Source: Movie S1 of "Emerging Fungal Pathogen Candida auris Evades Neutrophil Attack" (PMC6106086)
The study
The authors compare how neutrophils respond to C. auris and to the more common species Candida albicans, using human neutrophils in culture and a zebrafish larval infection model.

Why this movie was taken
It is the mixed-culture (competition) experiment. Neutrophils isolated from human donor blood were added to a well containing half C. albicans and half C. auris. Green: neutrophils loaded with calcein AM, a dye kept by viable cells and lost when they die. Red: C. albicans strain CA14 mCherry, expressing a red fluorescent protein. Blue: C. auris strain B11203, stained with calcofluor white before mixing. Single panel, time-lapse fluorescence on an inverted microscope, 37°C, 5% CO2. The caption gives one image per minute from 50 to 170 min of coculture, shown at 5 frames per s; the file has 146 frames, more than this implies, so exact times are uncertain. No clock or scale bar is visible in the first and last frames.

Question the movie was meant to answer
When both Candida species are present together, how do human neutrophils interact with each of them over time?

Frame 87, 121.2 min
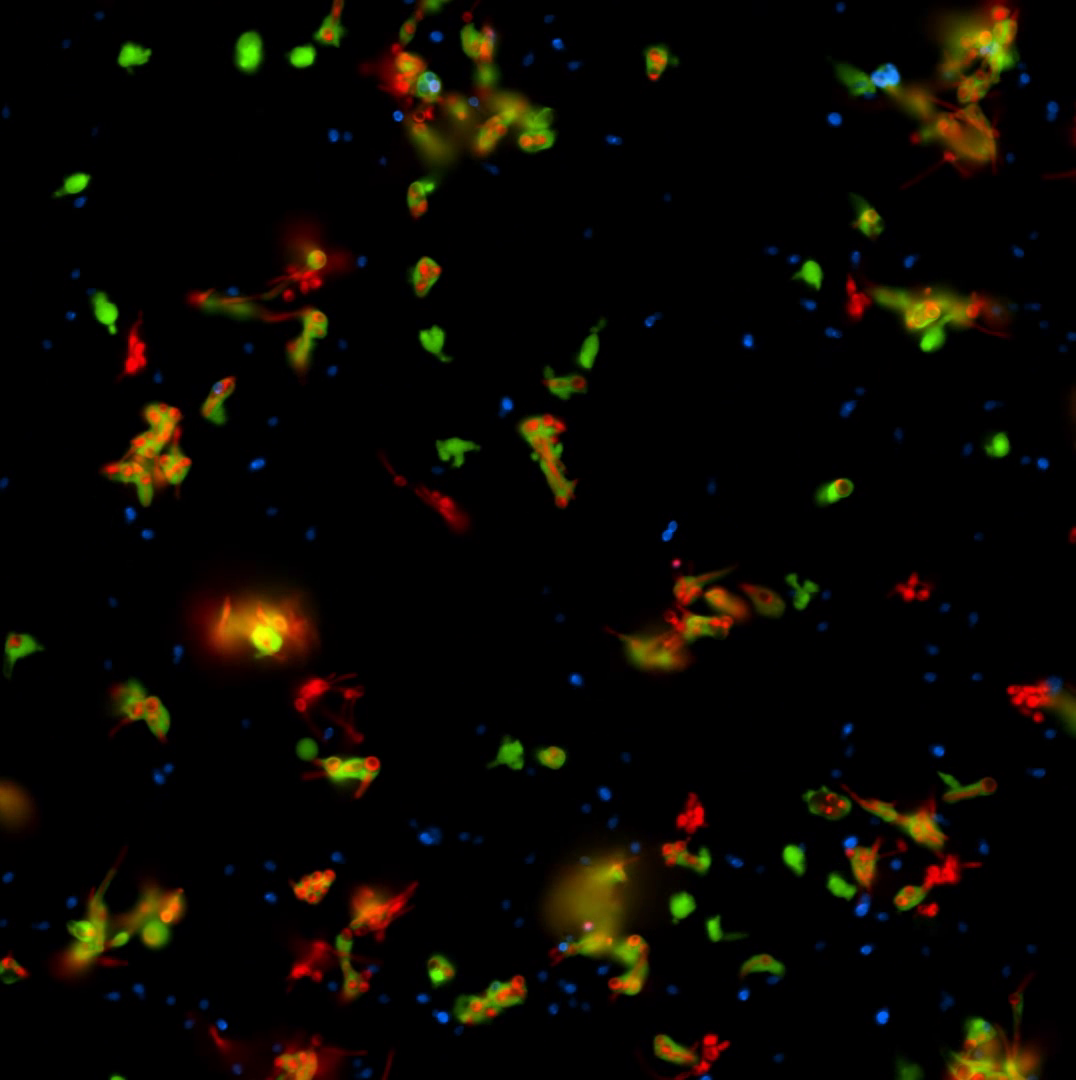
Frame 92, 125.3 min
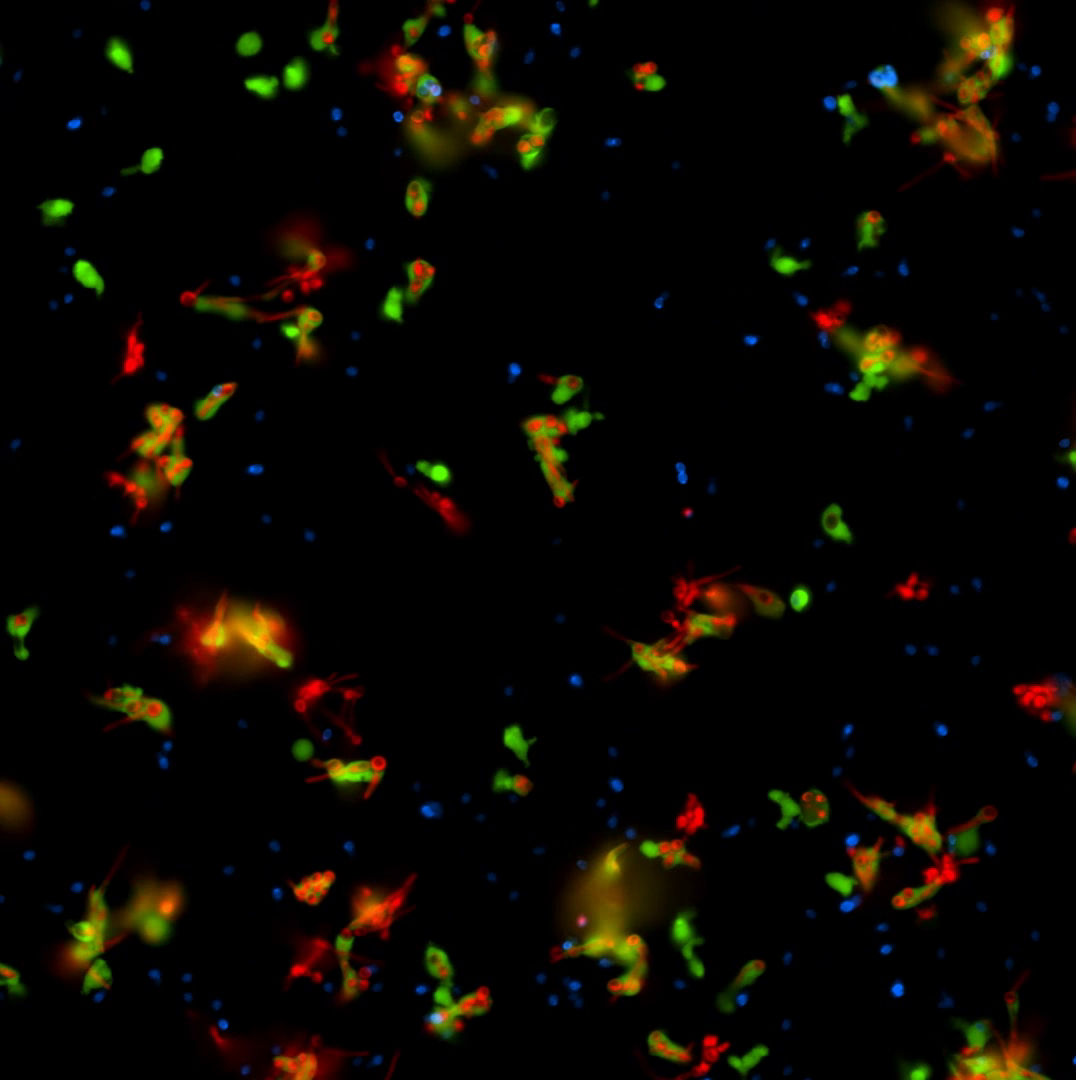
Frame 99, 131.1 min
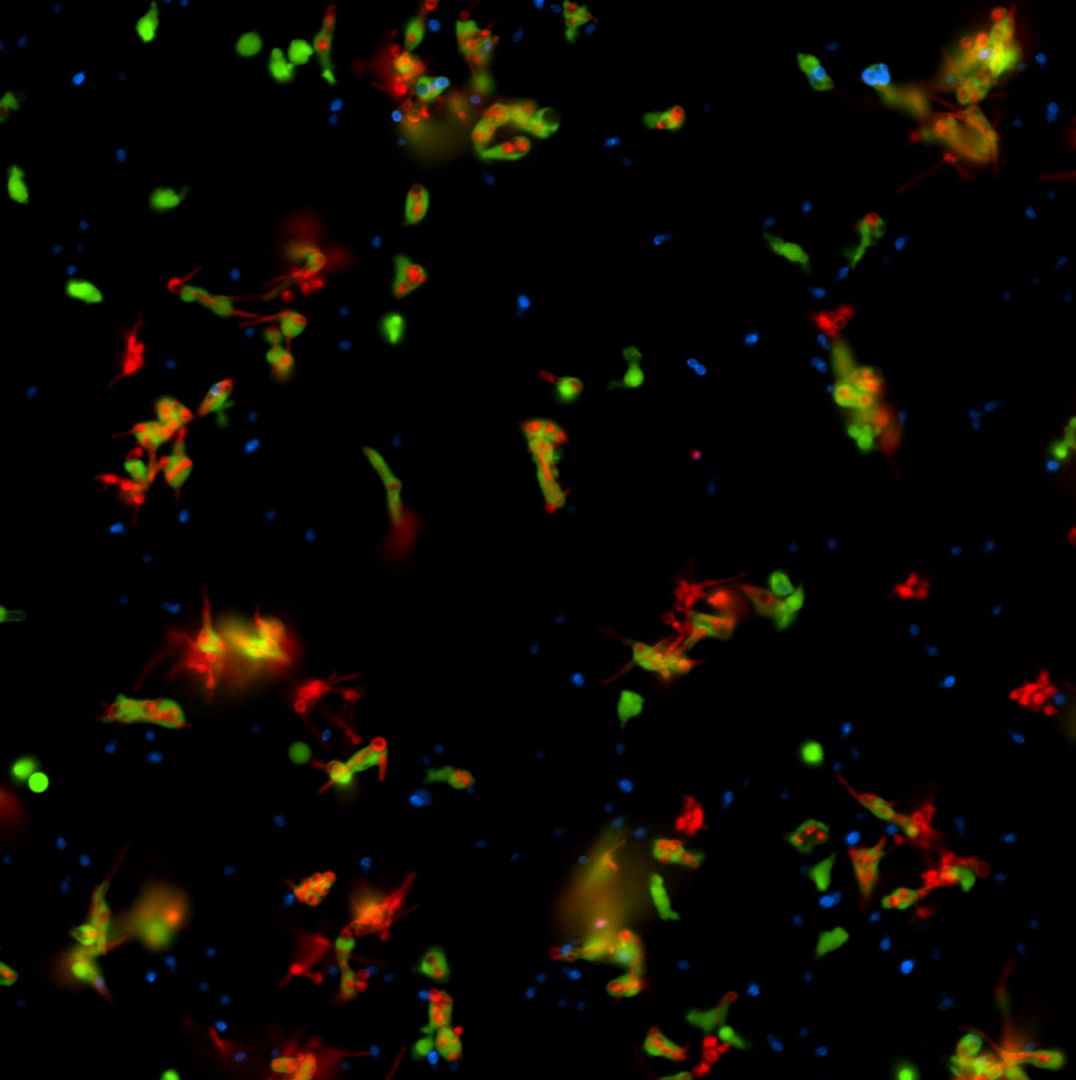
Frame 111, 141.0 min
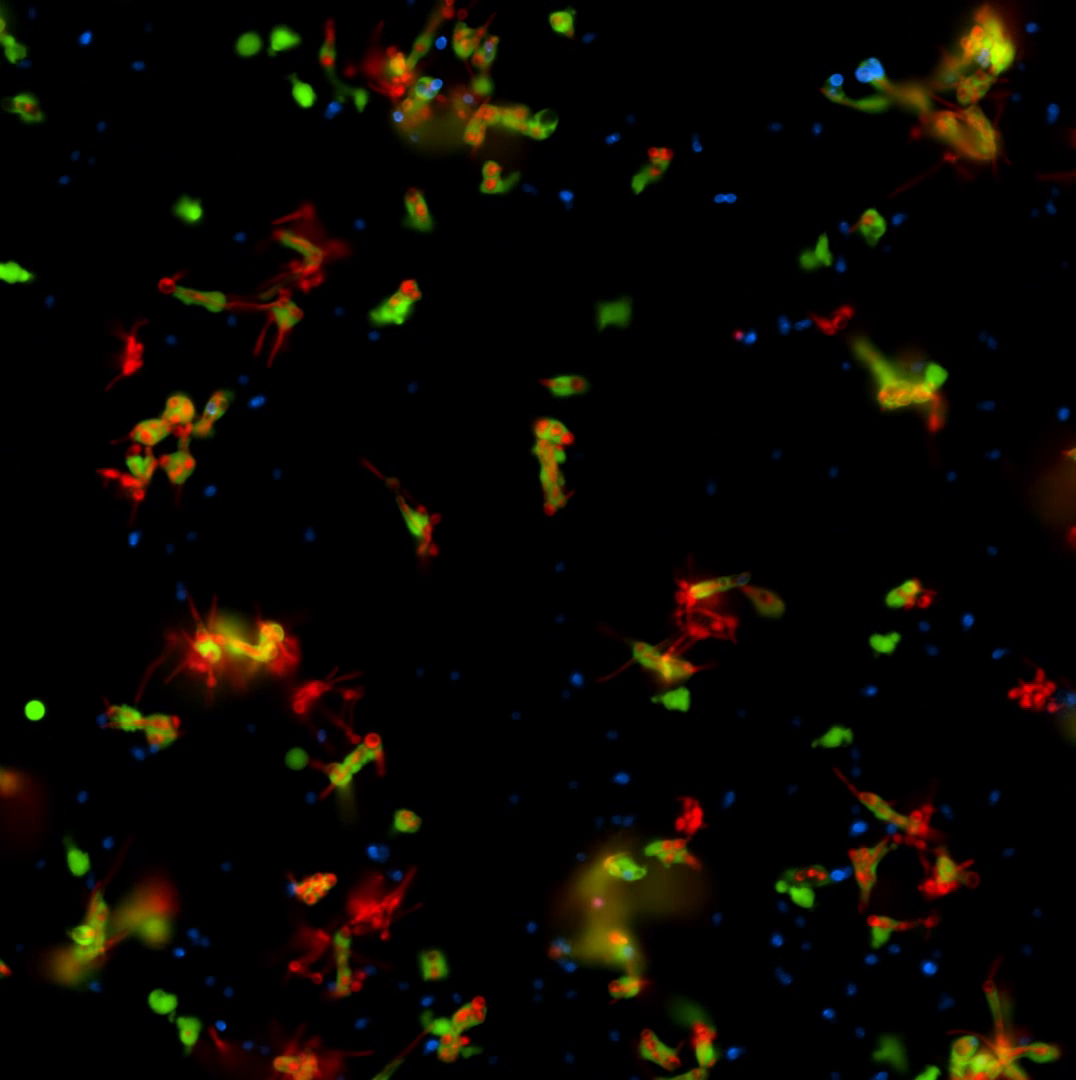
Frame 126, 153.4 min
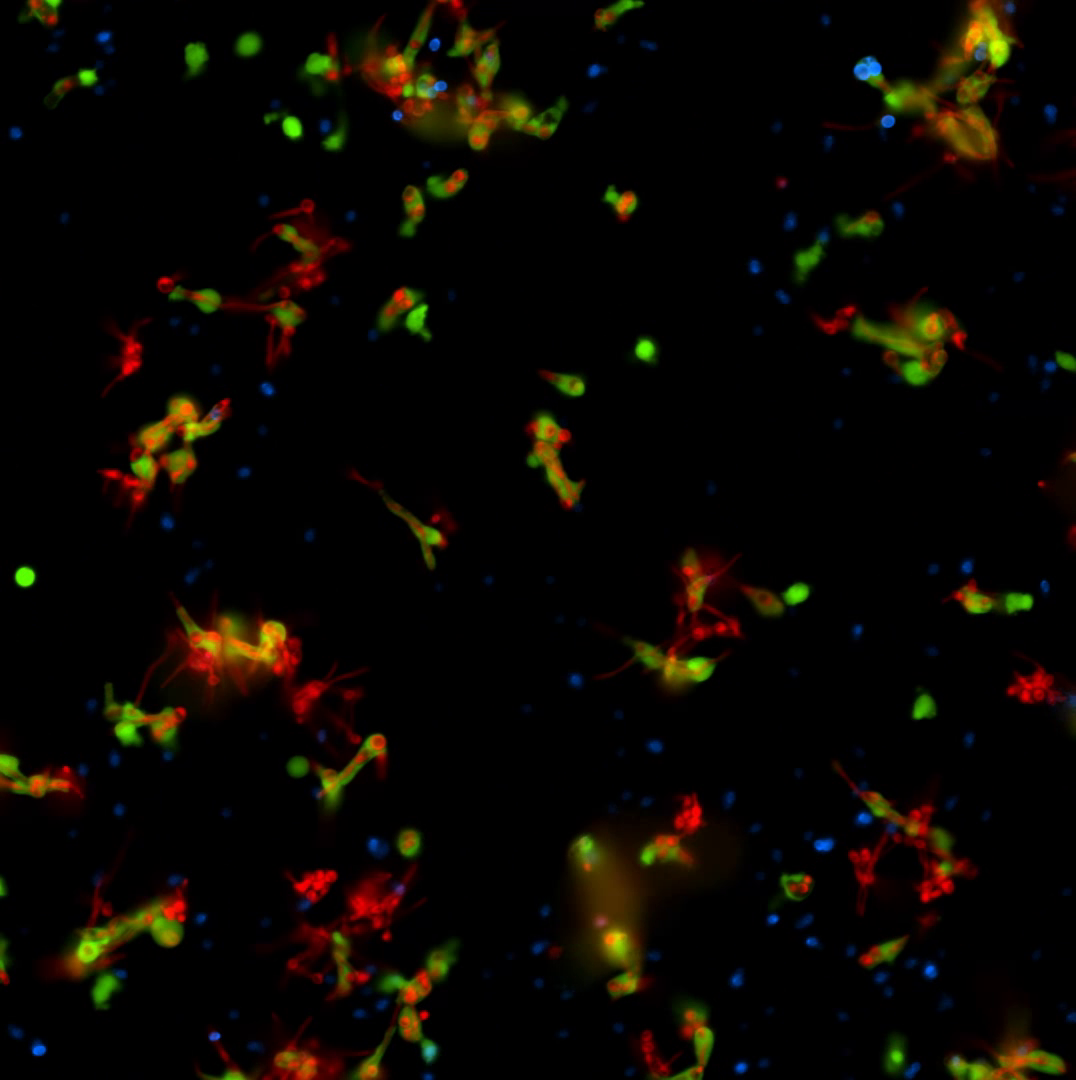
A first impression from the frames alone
A carrier that had twice withdrawn from C. auris displaces a C. auris cluster, then stays beside it for about half an hour without enclosing it. Seen: the C. auris cluster drifts up-field until about 128 min. The carrier then crawls up to it. From about 131 to 141 min the cluster moves sideways and back down-field alongside the neutrophil, against its earlier drift. Both then stay almost fixed from about 141 to 170 min. The neutrophil is rounded, keeps its calcein and its C. albicans, and sits beside the C. auris rather than around it. The notes describe failed contacts lasting minutes, not this long one. Inference: C. auris can be bound or pushed without triggering a phagocytic cup, and prolonged contact with an object too large to enclose may stall a motile neutrophil. Arrest for an unrelated reason, such as ageing or adhesion to the substrate, is equally possible.

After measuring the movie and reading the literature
Neutrophil nudges Candida auris clump, then stops nearby
In one event, a neutrophil already carrying Candida albicans touches a small Candida auris clump twice and apparently shoves it without swallowing it, then rounds up and stays beside it, with a visible gap, until the movie ends.

This is one event, and its most striking part, half an hour of contact, does not hold up. From frame 111 to the end, no frame of 36 has the calcein-positive edge within 2 pixels of the C. auris clump, and only 2 come within 4. The clump is not fixed either: it wanders about 20 pixels vertically without following the neutrophil. A dimmer tether cannot be excluded.

The shove does hold up. A neutrophil carrying red C. albicans, followed by its cargo from frame 46 to 146, reaches a small bright C. auris clump. Between frames 105 and 111 the clump moves 45 pixels down and 32 left. None of 161 other tracked blue objects moved down more than 19, and nearby floating yeasts kept going up. Five steps have a touch at either end; four of them are the largest of all 49 steps measured, at 13-14 pixels, against at most 7 for the rest, and all five point away from the neutrophil. That looks like pushing. Three facts limit it. The upward drift stopped before the touch. A settled yeast 57 pixels away also moved down by 15. And settled yeasts beside neutrophils elsewhere make large steps no more often than those far away, 2.1 against 2.0 per cent, while this carrier's earlier contacts show no obvious shove. So the push is claimed for this clump only.

The neutrophil then rounds and stops, keeping calcein and cargo. No green encloses the blue. Why it stops is untested. A C. albicans hypha ends as close as the C. auris, and the cell had paused and rounded before. 'Too large to enclose' is unlikely: the clump is about half the carrier's area, and neutrophils on oversized fungal targets spread.

The source paper already reports that C. auris is poorly engaged and that neutrophils stay rounded beside it, though its zebrafish image marks C. auris that appears inside a neutrophil. It plots no displacement, contact time or arrest. Neutrophils pushing fungal particles outwards before engulfing them is published for zymosan and Coccidioides. What remains new is a single push not followed by engulfment. Focus stacks, an actin reporter, bead controls and a second movie would be needed and are not available. I regard it as a small illustration of known evasion, not a new phenomenon.

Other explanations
(1) Local near-surface flow. For: drift stops before touch; a second yeast moves down (+15 v +45 px); both end near the C. albicans mass. Against: step correlation with that yeast 0.21 in y and 0.03 in x; large steps only around touches. As sole cause about 0.12; as a contribution likely.
(2) Arrest by C. albicans hypha, cargo or age. For: gap to hypha falls from 37 px (fr 111) to 5 px (fr 143); the carrier also rounded and barely moved at frames 66-74. Against: hypha nears only after slowing. Not separable.
(3) Arrest caused by C. auris contact. For: order of events; least mobile of 12 tracked carriers (range 7.4 px, median 39, inflated by merging cells). Against: <=4 px gap in only 2 of 36 frames; the range control is noisy (carriers with range <15 px: 1/8, 2/12, 1/4, 1/12 by epoch). About 0.15.
(4) Projection overlap at different heights. Needs z; step timing and direction argue against. About 0.08.
(5) A tether or lamella too dim for calcein. Sampled profiles fall to background through about fr 129, motion uncoupled; not excluded. About 0.1.

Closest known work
Nearest for phenotype: PMC6106086 (source, opened): rounded, viable, non-engulfing neutrophils beside C. auris; no dynamics. Nearest for mechanics: PMC4466529 (opened, passages): pedestal push-out of Coccidioides endospores before uptake; on oversized spherules the cell spreads. PMC3029235 (opened, passages): neutrophils push zymosan out 1.03 +/- 0.3 um, then engulf. What is left as new: one push of C. auris with no engulfment after it. Others: PMC8265655 (opened, passages): B11203 engages 15-20% of neutrophils, mannosylation mutants more; fixed times in the passages read. PMC13712894 (opened, passages): MNN1, Dectin-2 binding; no contact dynamics in the passages read. PMC3809565 (opened, passages): PMN-C. albicans video, tracks and engulfment times. PMC10101141 (opened, passages): gelsolin raises C. auris uptake; end-point counts.

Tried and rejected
Wider pushing: a check hinted at it (downward steps >6 px: 0.5% beyond 50 px from green, 3-5% within 12 px), but that mixed floaters with settled yeasts; restricted to settled bright yeasts the excess vanishes (2.1, 3.2, 2.5, 2.0% with rising gap). Rejected. Coupled wobble as evidence of binding: -0.08, rejected. Continuous contact: rejected at the calcein threshold (0 of 36 frames <=2 px). Carrier population control: inconclusive, small n and merging segmentation. Automatic carrier mask in a check sometimes dropped the dim protrusion, so contact was judged from profiles and a lower green threshold. The same carrier's earlier contacts (frames 53-64) were viewed, not measured: the protrusion nears or meets C. auris and withdraws, with no comparably obvious shove; this speaks against a regular effect. Searches showed no paper on dynamics of failed C. auris contacts by title or abstract.

